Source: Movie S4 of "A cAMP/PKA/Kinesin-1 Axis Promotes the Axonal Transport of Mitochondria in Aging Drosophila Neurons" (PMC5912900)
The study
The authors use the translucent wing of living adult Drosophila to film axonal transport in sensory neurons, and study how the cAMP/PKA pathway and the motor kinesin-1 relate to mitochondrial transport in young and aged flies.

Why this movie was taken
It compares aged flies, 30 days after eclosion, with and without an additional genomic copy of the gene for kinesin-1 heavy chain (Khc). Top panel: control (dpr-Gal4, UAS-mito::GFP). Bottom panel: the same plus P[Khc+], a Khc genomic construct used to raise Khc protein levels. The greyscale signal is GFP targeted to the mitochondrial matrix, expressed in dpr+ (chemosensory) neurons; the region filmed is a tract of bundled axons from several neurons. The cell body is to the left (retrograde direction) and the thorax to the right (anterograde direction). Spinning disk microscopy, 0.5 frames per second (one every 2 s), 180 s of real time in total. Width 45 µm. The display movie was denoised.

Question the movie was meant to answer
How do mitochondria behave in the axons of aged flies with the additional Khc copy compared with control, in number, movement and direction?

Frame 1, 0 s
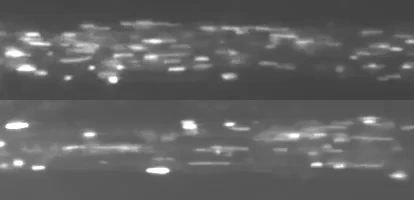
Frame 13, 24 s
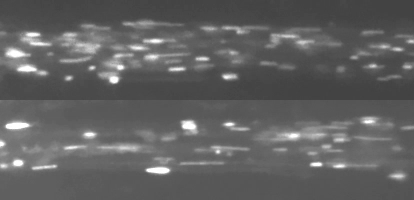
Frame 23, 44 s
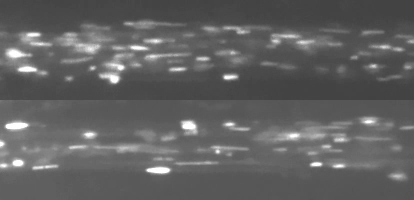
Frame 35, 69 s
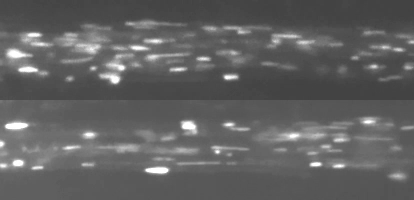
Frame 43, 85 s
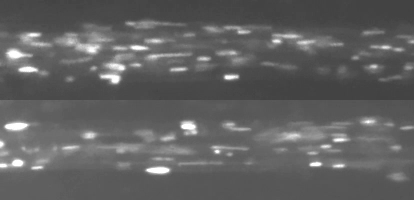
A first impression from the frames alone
Movement is concentrated in a few lanes, as if only some axons are active. Seen: in the Khc tract the faint runner, the soma-side traveller and the long retrograde thread all travel in the same narrow strip near the lower margin, with a second cluster of moves in mid-tract. The mitochondria along the upper margin hardly move for 180 s. In the control, the strongest anterograde and retrograde runs both pass the same parked organelle. Inference: transport competence may differ between neighbouring axons (activity, age damage, microtubule state or motor supply), so one active axon in the field could dominate the genotype contrast. The notes count organelles per tract but do not test this.

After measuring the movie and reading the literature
No sign that few lanes carry all movement
In aged fly wing nerves a few moving mitochondria share a line, but 48 runs in four movies share lines no more often than chance predicts, although axons could not be told apart and milder differences between them remain untested.

The first reader saw several mitochondria use a strip along the lower margin of the Khc tract, a quiet upper margin, and two control runs passing one place, and asked whether only some axons are active. No axon was labelled singly, so that question cannot be settled here; what can be tested is whether runs share lines more than chance.

The runs are real. In drift-corrected kymographs a faint anterograde runner and a retrograde thread keep within about 0.12 µm of one line over most of their overlap. The bright soma-side traveller runs on another, 0.25 µm away at first and about 0.7 µm later. The upper margin is mostly parked, but one small mitochondrion travels 10 µm there. In the control the strongest anterograde and retrograde runs do overlap, and its runs keep to the upper half (p=0.02, one of seven panels, uncorrected).

The sharing is not beyond chance. Against the levels of parked mitochondria the Khc panel has two close pairs where 2.9 are expected, the control one where 0.9 are; none of five tested panels in three other movies exceeds chance. Over 48 runs in eight panels, ten pairs were found; an even spread gives 17, three active lanes 66, ten lanes 32. The authors' own Fig 4B traces, read by eye, give more sharing, four pairs among seven Khc runs against 2.2 (p=0.17), still compatible with chance.

The test has limits. My count is below even (P=0.03), so overlapping runs were probably missed. Two missed sharing runs per panel would make six to ten active lanes fit, and the three published control traces exclude nothing. Two or three lanes remain excluded in the Khc panel by both sets of tracks. Counts per wing in Fig 4C are Poisson-like (variance/mean 0.79 and 0.94, nine wings each). This speaks against random bursts but not against a fixed set of active axons, which gives the same value.

The paper draws these traces but counts per tract of bundled axons. The earlier paper on this nerve states that a single focal plane was imaged, so run-free zones may be partly out of focus. Activity and damage change transport in mouse nerve axons, so unequal axons are plausible, but this movie does not show them.

Conclusion: shared lines are seen, concentration in two or three lanes is contradicted in the Khc panel, and milder inequality is untested.

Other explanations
1) Two or three active lanes carry all traffic: about 3%. For: A and C share a line, the two control runs share a line, control runs in one half. Against: Khc panel pairs, mine and the authors'. The authors' 3 control traces cannot exclude it for the control.
2) Uneven run rates over a larger number of axons: about 25%. Not tested; compatible with six to ten lanes if about two sharing runs per panel were missed.
3) Focal plane: a single plane was imaged in the earlier method paper, so run-free zones may be out of focus. Not measured; may add to any of the above.
4) Drift or the frame 58-59 jump mimicking motion: rejected for the main runs, which form oblique lines while parked neighbours stay put.

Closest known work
Nearest: PMC5912900 (source, opened): same fields and traces; no test of run spread found. Left over from this work: only a null comparison of run positions.
PMC4732301 (opened around keywords): same nerve, runs per 50 µm of tract, single focal plane; no per-axon rates in passages read.
PMC3876979 (opened around keywords): impulse conduction raises mitochondrial transport in adult mouse nerve; a known way axons could differ; not aged fly.
PMC6160719 (opened around keywords): transport plugging selective for small axons in inflamed mouse nerve, focal accumulations in about 10% of axons; disease, not ageing.
PMC5595681 (opened around keywords): ageing mitochondria in fly wing axons; no per-axon run rates in passages read.

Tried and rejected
Temporal SD maps: dominated by edges of bright parked organelles and focus jumps. Automatic detection not used: focus flicker in other movies, so runs were seeded by hand. Fraction of parked organelles near run lanes (0.33-0.84): rises with run number, not used. Fano factor as a lane test: withdrawn, since fixed active axons also give 1.0. Searches for axon-to-axon variation found no per-axon fly wing study.

